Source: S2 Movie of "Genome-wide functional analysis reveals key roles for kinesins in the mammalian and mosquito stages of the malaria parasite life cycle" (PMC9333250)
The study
The authors tag each of the nine P. berghei kinesins (microtubule-based motor proteins) with GFP to see where it is, and delete or knock down the genes to test what they do through the life cycle in mouse and mosquito.

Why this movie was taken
It is part of a motility assay on ookinetes, the stage that develops from the zygote and in wild type is motile and invades the mosquito gut wall. The parasites here lack the kinesin-20 gene (Δkinesin-20, made in a GFP-expressing parental line); S1 Movie is the matching control, WTGFP. A 24 h ookinete culture was mixed with an equal volume of Matrigel, sealed under a cover slip and left to set at 20°C for 30 min. Single panel, differential interference contrast (DIC, grey), 63x objective; no fluorescent marker is shown. By the methods, one frame every 5 s for 100 cycles, about 8 min. No clock or scale bar is printed in the frames.

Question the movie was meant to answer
How do ookinetes without kinesin-20 behave in Matrigel, in terms of movement, over these minutes?

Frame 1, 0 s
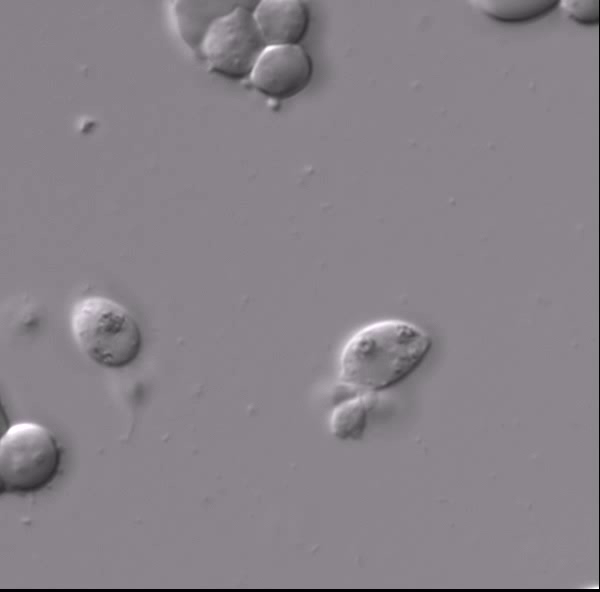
Two Plasmodium cells lie in the gel among blood cells. The larger is probably the Δkinesin-20 ookinete under test: a plump body tapering to one blunt point, with dark, grainy clusters that are probably haemozoin, the crystal left from haemoglobin digestion in the blood stage. Smaller bodies cling to its broad end; they could be host-cell remnants or debris. The oval, pigmented cell nearby could be another misshapen ookinete, or a zygote or unfertilised female gamete; DIC alone cannot tell.

In wild type, the zygote pushes out an apical protrusion and elongates into a slender, curved ookinete, its shape held by a pellicle of membrane sacs, a supporting protein network and subpellicular microtubules. It then glides without cilia or pseudopods: myosin A, anchored in the pellicle, drives actin and linked surface adhesins such as CTRP rearward, so the cell advances apical end first. Matrigel supplies a substrate to grip.

The broad outline suggests that shaping is disturbed without this kinesin, though one cell cannot establish that. Since gliding force comes from actin and myosin, the movie asks whether a cell built this way can still move. A single frame gives shape, not motility; the blood cells can serve as landmarks only if they prove to stay put.

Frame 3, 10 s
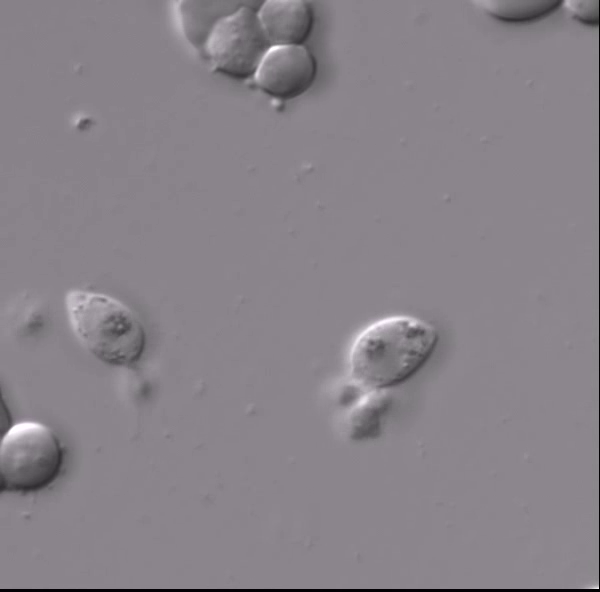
Both parasites change their position or attitude, so these cells may be alive and engaging the gel, though 10 s is too short to prove it. The larger cell shifts by about a tenth of its length toward its blunt point, probably the apical end, with the bodies at its broad rear following. That is the direction the actin-myosin motor should drive it. However, the blood-cell cluster also drifts the same way by about half as much, other blood cells shift far less and loose particles drift the opposite way, so the gel is not moving as one block and the cluster is a poor landmark. Part of this could be passive flow.

The oval cell now shows a pointed end and a longer outline, with most of the change in the last 5 s. It has probably tilted or rolled to bring a hidden tip into the focal plane, since building an apical protrusion takes hours. A second misshapen ookinete therefore becomes more likely than a round zygote or gamete. The changing look of the pigment in both cells fits rolling or a change of focus.

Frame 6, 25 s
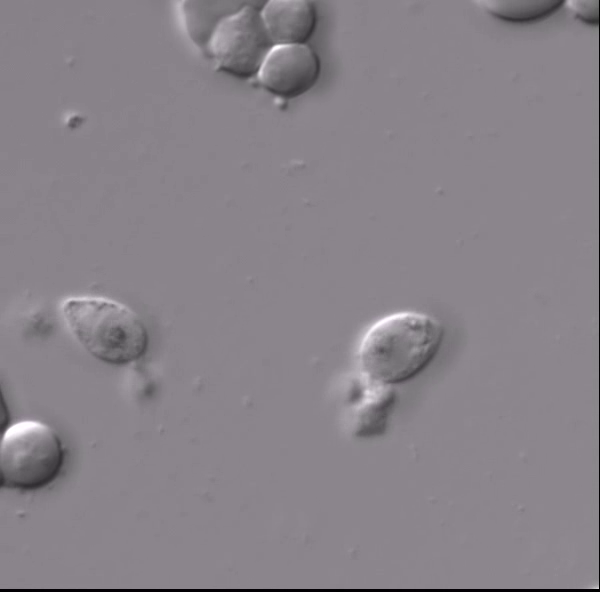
Both cells probably glide and turn under their own power, so actin-myosin drive seems to survive despite the blunt shape. The larger cell again creeps toward its blunt tip, by about a seventh of a blood cell's width (roughly 1 µm in 15 s), carrying its trailing bodies along. The nearest blood-cell cluster moves about half as far, another barely moves, and loose particles drift partly the opposite way. A single passive current therefore explains the advance less well than before, though local gel movement could contribute.

The smaller cell stays nearly in place but swings its pointed tip sideways by roughly 10°, mostly early on, about its rear end. Its pigment shifts relative to the outline, and in the larger cell the rear cluster fades steadily. Both suggest rolling, although a change of focus could mimic it. Wild-type ookinetes rotate as they glide through Matrigel, so this may be the same action yielding little progress.

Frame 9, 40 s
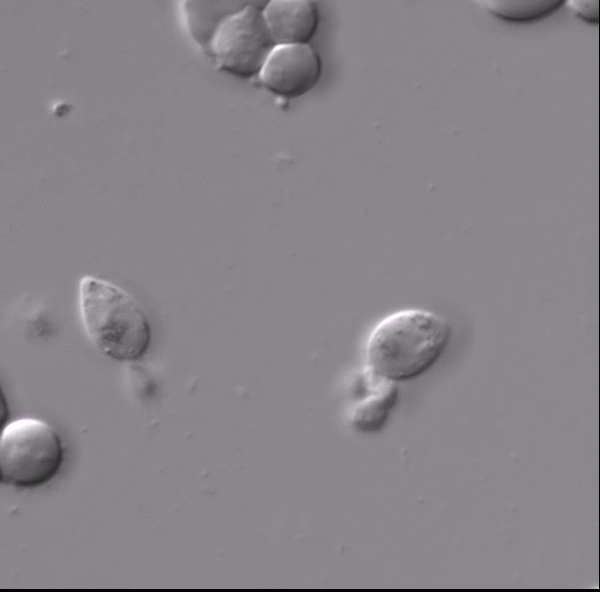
The pointed cell is actively turning and has reversed its swing: its tip now sweeps back about 20° toward the other ookinete, slowly at first and then faster, while its broad rear and the body trailing from it stay almost still. Nearby blood cells barely move and loose particles drift without turning it, so passive flow is an unlikely cause. Its pigment shifts toward one flank and new granules appear near the rear, which supports rolling. Myosin A is probably pulling surface adhesins rearward along actin, but with the rear held or too broad to follow, that force becomes rotation rather than progress.

The other cell advances toward its blunt tip by about a tenth of a blood-cell width, roughly 0.6 µm in 15 s, while loose particles drift the opposite way. That strengthens the case for weak, slow gliding. Its trailing bodies lag and change shape, perhaps adding drag. Calling the pointed cell smaller now looks wrong: tilted into view, it is about as long as the other.

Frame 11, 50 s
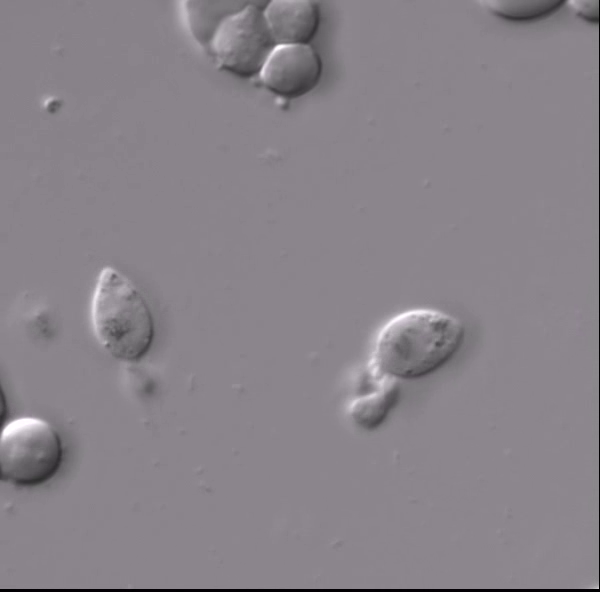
The ookinete with the trailing bodies is gliding more convincingly. It advances about 1 µm toward its blunt tip in two similar 5 s steps (taking a blood cell as about 6 µm wide), two to three times its earlier rate. The blood cells hardly move and loose particles drift the opposite way, so active traction is now the best explanation. The bodies behind it no longer follow: the outermost shifts slightly backward and more of the link between them shows, as if the cell is pulling against a tether. Its front pigment rearranges and its outline lengthens, which could reflect rolling or tilting as well as stretching.

The pointed ookinete still pivots about its nearly stationary rear, turning roughly another 15°, mostly in the first 5 s. Its body looks narrower and more symmetrical, supporting rotation about its long axis. Loss of kinesin-20 therefore does not appear to abolish the gliding motor; these two cells seem to differ in whether its force yields progress or turning.

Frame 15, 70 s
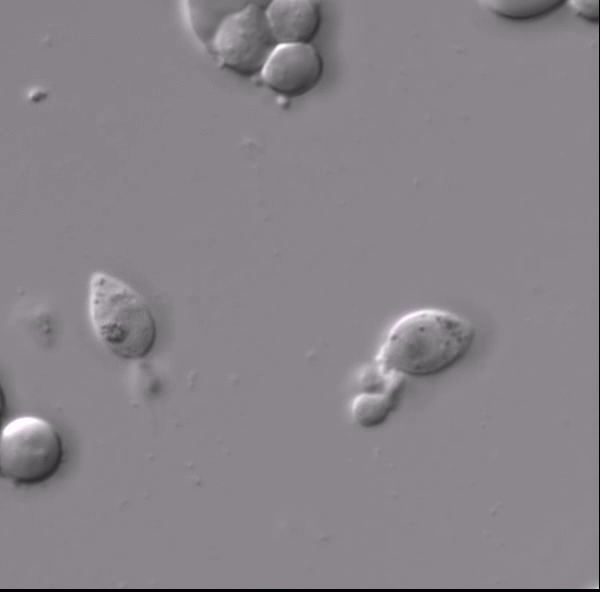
The pointed ookinete is probably swinging its tip around a cone while its rear stays nearly anchored. The tip first edges about 5-10° toward the other ookinete and blurs as it leaves the focal plane. In the last 5 s it snaps back by almost 20° and sharpens again, with a more lopsided outline and a crisper pigment cluster. A curved cell rolling on its long axis would do this, so the flat pivot I described earlier looks incomplete. An active bend or tilt could also contribute.

The other ookinete keeps gliding, about 1 µm in 20 s in fairly even steps, while nearby blood cells barely move. That is half the preceding rate, so the burst was not sustained. Its outermost trailing body moves only about a third as far, and the link lengthens, supporting the tether idea. Granules emerging along its rear flank suggest slow rolling too. Myosin-driven traction probably persists without kinesin-20, but drag, a broad body or weak adhesion may limit progress.

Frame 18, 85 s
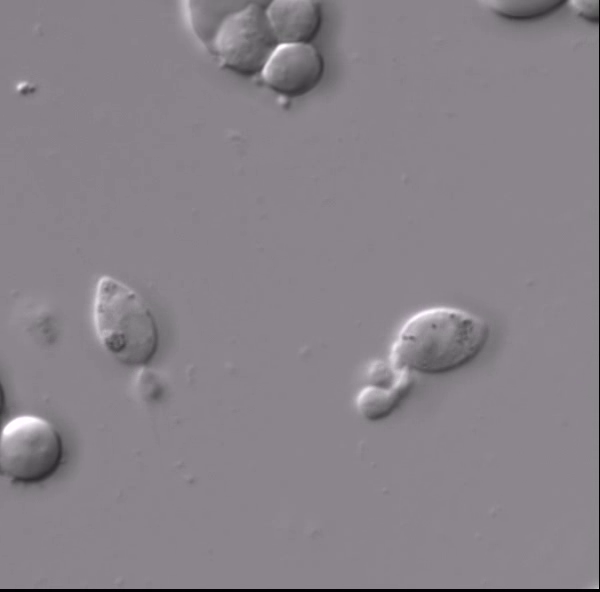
The ookinete with the trailing bodies picks up speed again, so its traction probably fluctuates rather than fading after one burst, as I implied. It advances about 1.4 µm toward its blunt tip in 15 s, in three fairly similar steps, while the blood cells stay put and loose particles drift the opposite way. That brief rate, roughly 5-6 µm/min if the blood-cell scale holds, approaches the wild-type average of 6.8 µm/min reported in Matrigel (PMC3402405). Its outer trailing body moves a little over half as far and is drawn toward the cell mainly in the last 5-10 s, as if the tether has tightened. The front pigment spreads from one flank across the body and rear granules move inward, consistent with slow rolling.

The pointed ookinete has stopped swinging its tip. Instead, tip, pigment and rear shift rearward together by about 0.7 µm, against the particle drift, and its trailing body sharpens. It may be slipping, recoiling elastically or tilting in the gel; none of these is productive gliding.

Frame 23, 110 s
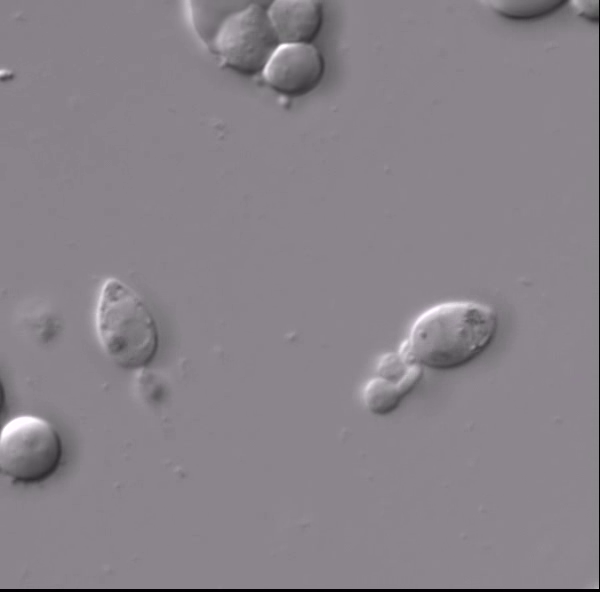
The ookinete with the trailing bodies is still gliding, now at a modest pace. Its body advances roughly 1.4 µm in 25 s, about 3 µm/min, in small steps. Its outermost trailing body covers about two-thirds to three-quarters of that distance, so the connection now seems taut and the cell is probably hauling the load. Nearby blood cells stay put. Loose particles drift obliquely across its path rather than straight backward, as "opposite" implied earlier, but their drift still cannot explain the advance.

Paired rear granules fade while a single dark one appears, and the front pigment gathers toward one flank as refractile granules sharpen along the other. With a slightly shorter, blunter outline, this suggests rolling plus tilting, so gliding and rotation still seem coupled without kinesin-20.

The pointed ookinete makes no progress. Its tip edges about 5° toward the other cell around a fixed rear. Its pigment cluster blurs while flank granules emerge, consistent with slow rolling, though defocus could contribute.

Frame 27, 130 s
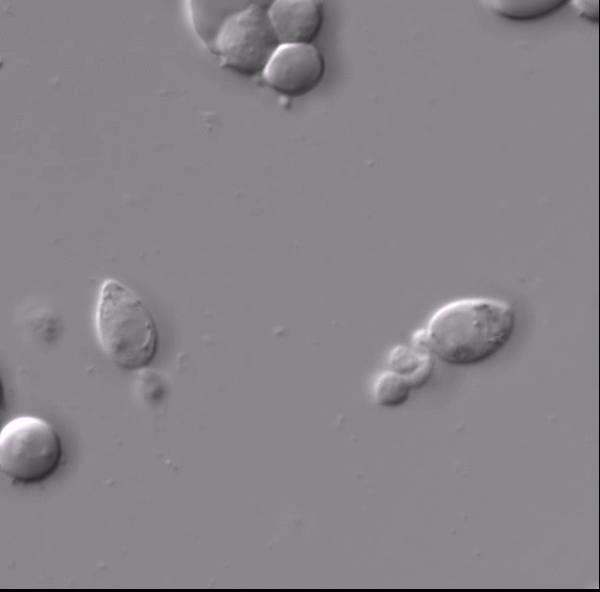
The ookinete with the trailing bodies is still gliding, but its drive varies. It advances about 1.8 µm toward its blunt tip in 20 s, most of it in the first 10 s, and slows markedly by the end. That averages roughly 5 µm/min, again assuming a 6 µm blood cell. The blood cells stay put and loose particles drift mainly against it, so the pull must come from the cell.

Its outermost trailing body covers only about two-thirds of the distance, while the connecting strand curls into a hook. A taut tether would straighten, so I overstated the tautness; the cell is probably twisting a loose, deformable chain as it rolls. The compact front pigment spreads into a band, the rear granule reaches the margin and the tip becomes lopsided, all consistent with rolling.

The pointed ookinete gains no ground. Its rear pigment fades while a granular flank sharpens, suggesting slow rolling in place, or a focus change. The two cells still differ in progress, despite the same missing kinesin.

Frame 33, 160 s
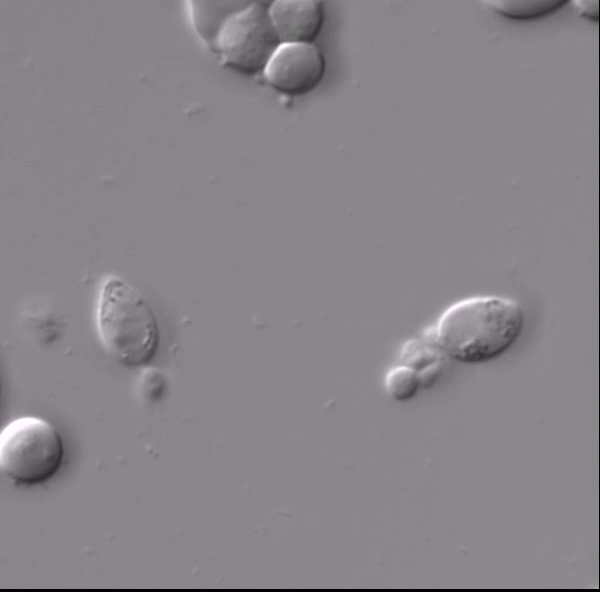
The ookinete with the trailing bodies is gliding more slowly but has not stalled. It advances about 0.9 µm toward its blunt tip in 30 s, roughly 2 µm/min. The outermost trailing body now moves farther, about 1.3 µm, and the open hook folds into a compact cluster, so the load is catching up rather than lagging. That body sharpens as the link blurs, while rear pigment becomes crisp along the flank opposite the one it lay near at the start, and the front band breaks up. In between, the rear pigment was a blurred shadow crossing the body, as expected if it passed over the far, out-of-focus face. The cell has therefore probably made close to half a turn about its long axis during its main advance, winding the loose chain around, although some of this could be tilting or refocusing.

The pointed ookinete may also be gaining a little ground: tip, rear and trailing body together creep about 0.4 µm tipward, beyond the tiny shift of the blood cells. New granules near its tip and flank fit continued slow rolling. The contrast between the cells may therefore be one of degree: force is still generated without kinesin-20 but yields little travel here.

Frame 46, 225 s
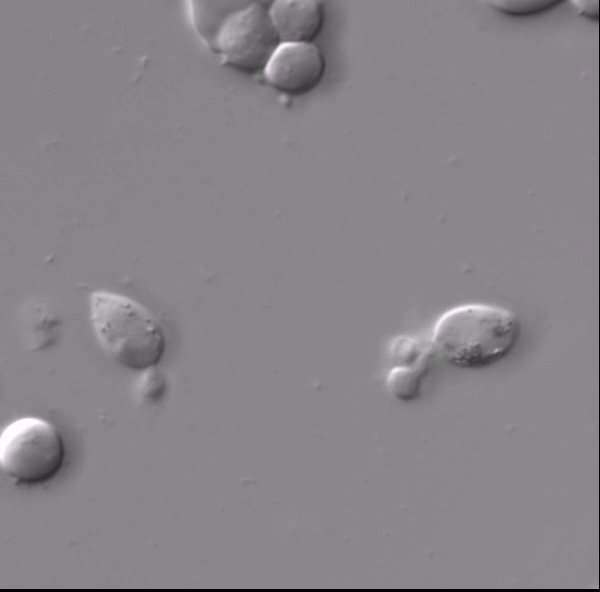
The ookinete with trailing bodies has stopped making headway. It edges forward slightly until about 190 s, then slips back roughly 0.5-0.7 µm by 205 s while the blood cells stay put, ending displaced backward and sideways with its tip turned about 10°. Its traction may have failed, letting stretched gel or adhesions recoil. Rolling continues, at least slowly: the main pigment stays along its flank, where a turn shows least, but granules near the front climb from that flank to the midline, mostly by 200 s. The trailing cluster reopens as its middle body swings outward, so my idea of steady winding was too simple.

The pointed ookinete is still generating force. After little change, its tip swings about 15° away from the other cell in the last 10 s, around a nearly fixed rear; its outline shortens and granules shift. This repeats the sudden swing at 70 s and favours intermittent turning on an anchored rear. Without kinesin-20, these cells can still move, but the movement is episodic and yields little travel.

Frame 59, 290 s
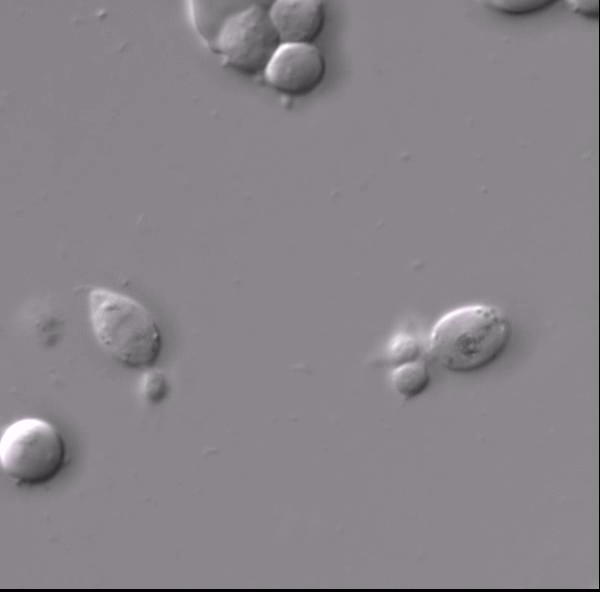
The ookinete with trailing bodies keeps turning but gains no ground, so rotation and travel have come apart. Mostly between 235 and 260 s, its main pigment cluster moves from one flank toward the midline, in crisp focus, while the front pigment shifts to the opposite flank. Both cross the near face in the same direction, as expected from rolling. Meanwhile its front swings 15-20° and withdraws roughly 1 µm, while its rear hardly moves; tilting probably accounts for part of this shortening. Its trailing bodies draw closer late on. Surface motors may still turn the cell while adhesion fails to hold the force needed for advance.

The pointed ookinete slips back about 0.7 µm by 250 s as its tip blurs and its outline shortens, so it has probably also dipped out of the focal plane. It then lurches tipward between 250 and 260 s, the tip sharpens, and it holds with a net gain of only about 0.3 µm while its trailing body stays behind. Its flank granules fade, fitting slow rolling or refocusing. Both cells remain active without kinesin-20 yet barely travel.

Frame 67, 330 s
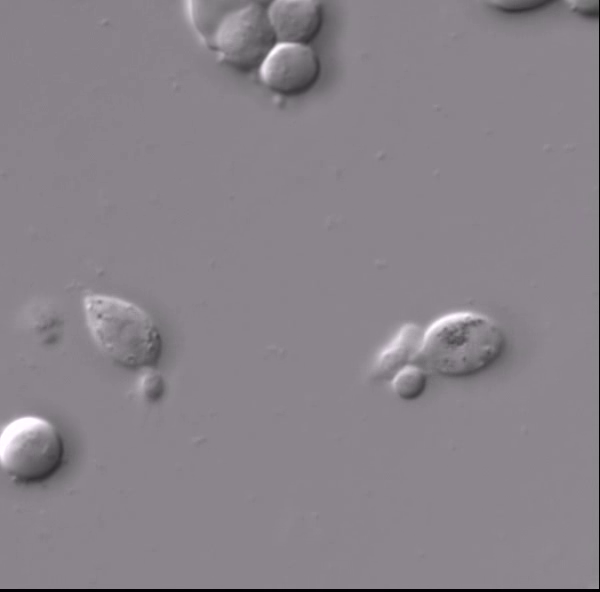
The ookinete with trailing bodies keeps rolling without advancing, so turning outlasts travel. Mainly between 310 and 325 s, its main pigment cluster passes from the midline toward the flank that already carries the front pigment, while new granules come into view along the opposite flank. This continues the earlier direction of roll by very roughly a quarter turn, and such coordinated movement is hard to explain by defocus alone. Meanwhile its front swings back by nearly 20°, undoing the previous swing. Such a wobble could come from a lopsided or tilted cell rolling, though active bending is possible. Its trailing bodies are dragged into a new arrangement: one stretches along the cell's rear while the other sharpens and stays put.

The body slips back about 0.5 µm by 305 s, then shifts mainly sideways. The nearest blood-cell cluster drifts back by a similar 0.5 µm, and loose particles go much farther, so most of the backward slip is probably passive rather than recoil.

The pointed ookinete is quiet at first, then its tip swings about 5-10° away from the other cell after 310 s around its fixed rear, as flank granules emerge. Surface motors probably still work without kinesin-20, but their force mostly rotates these broad cells.

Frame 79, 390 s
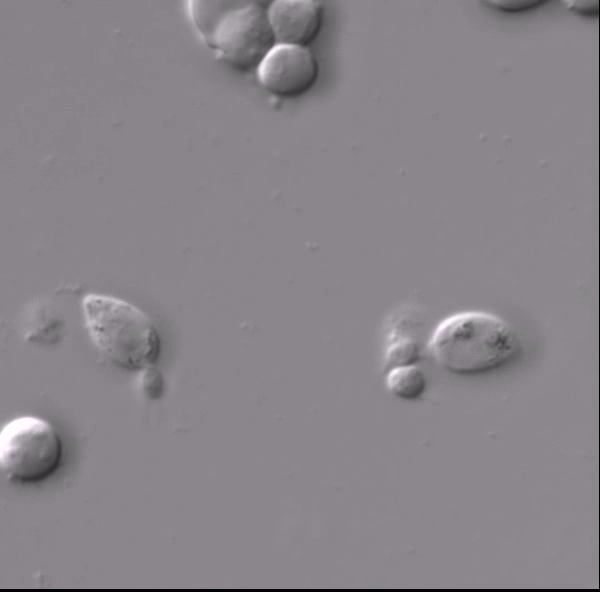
The ookinete with trailing bodies has resumed gliding while still rolling, so its stall was a pause and not a lasting loss of traction. It advances roughly 1 µm toward its tip in 60 s, mainly in two spells, around 340-360 s and after 370 s. Blood cells barely move, and loose particles drift the opposite way. Meanwhile, a granule cluster comes into view on one flank near the front and crosses toward the midline, as the main cluster narrows against the opposite flank, close to where it lay at the start. With the earlier passage over the far face, that makes about one full turn in six minutes. The front turns about 15° further until 360 s, then part of the way back, and the tip looks sharper. The trailing bodies stay behind, exposing a thin link to the cell's rear; stretching or partial release could both explain this. Surface adhesion has probably re-engaged, letting some myosin force become travel again.

The pointed ookinete makes no clear progress. Its tip swings about another 8° away from the other cell by 335 s, with a flatter outline, and then eases back, so turning persists; its granules change only subtly, leaving slow rolling uncertain. Without kinesin-20, gliding remains possible in at least one cell, but it is slow and intermittent.

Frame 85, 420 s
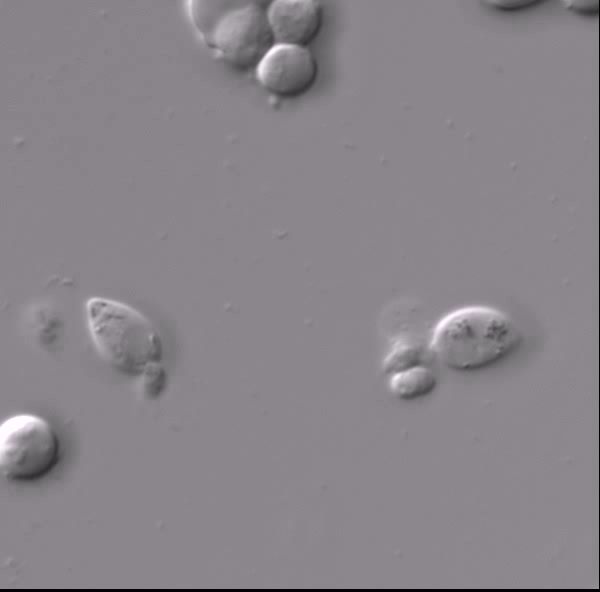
The ookinete with trailing bodies rolls on but its travel has stalled again, so the resumed gliding was another short spell. It edges tipward by no more than about 0.3 µm up to 405 s, then loses most of that. It also shifts about 0.4 µm sideways, the way loose particles drift across it, which may be passive. Its front pigment continues from the midline toward the flank, while the older cluster leaves that flank, loosens and moves inward. Opposite motion is expected if one cluster is on the near surface and the other has rounded the edge onto the far side, so rolling fits better than tilting. The lowest trailing body lengthens toward the cell, probably tugged or turned by it.

The pointed ookinete is still turning on the spot. Its tip swings about 10° away from the other cell by 405 s, as its outline narrows, then swings back slightly beyond its starting angle by 420 s. It ends about 0.5 µm rearward, against the particle drift, closing the gap to its trailing body. Its granules rearrange, suggesting some roll. Elastic recoil in the gel, or weak adhesion, could explain the lost ground.

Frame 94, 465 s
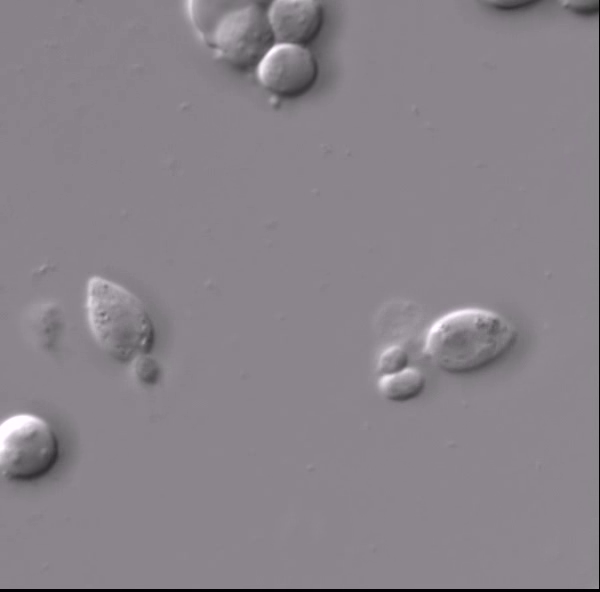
The two ookinetes have now swapped roles: the pointed one makes its clearest advance so far while the other fails to hold ground. The pointed cell's tip moves about 2 µm forward and swings about 10° toward the other ookinete. The step is fastest from 455 to 465 s, when its rear and trailing body follow by roughly 1 µm, as if the rear comes free once enough traction builds. Loose particles drift partly the same way, so flow may help, but the blood cell and blurred body nearby stay put. Its outline narrows and new granules appear on its flank, which fits gliding with rolling. I was therefore wrong to treat its rear as a lasting anchor.

The other ookinete stays tied to its trailing bodies by a thin strand, clearest around 440 s and faint at the end. A pale round outline about 5 µm across, perhaps a red-cell ghost, lies beside the strand. The cell edges tipward until about 440-450 s, then slips back some 0.8 µm, mostly as the pointed cell steps forward. The coincidence could mean local gel movement, but its trailing bodies and nearby blood cells stay put, so failing adhesion is as likely. Its rear pigment fades and its tip sharpens, suggesting rolling and tilting. Gliding without kinesin-20 is possible in both cells, but it is episodic.

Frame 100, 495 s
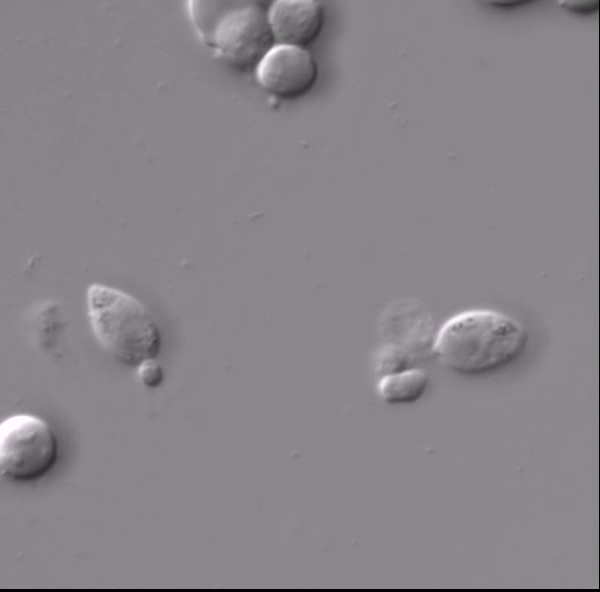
The ookinetes have swapped roles again, so traction in each still comes and goes. The one with trailing bodies regains about 1 µm toward its tip, mostly after 485 s (briefly about 4 µm/min). Loose particles drift the opposite way and blood cells stay put, so it is probably gliding actively. Its granules regroup, which fits rolling or refocusing. The thin link between its rear and the cluster shows clearly again, and the faint nearest body is drawn along while the lowest hardly moves, so the load still trails behind.

The pointed ookinete gradually loses about 0.9 µm, nearly half its recent advance, against the particle drift. Elastic recoil as adhesions give way is likely, though tilting could contribute. Granules appearing near its tip suggest continued rolling.

Across these eight minutes, the two cells without kinesin-20 remain motile, but sustained travel is limited: the leader made most of its headway before 160 s. Actin-myosin force apparently persists; the broad shape, drag or weak adhesion may waste it. Two cells cannot separate these, and the comparison needs the control.

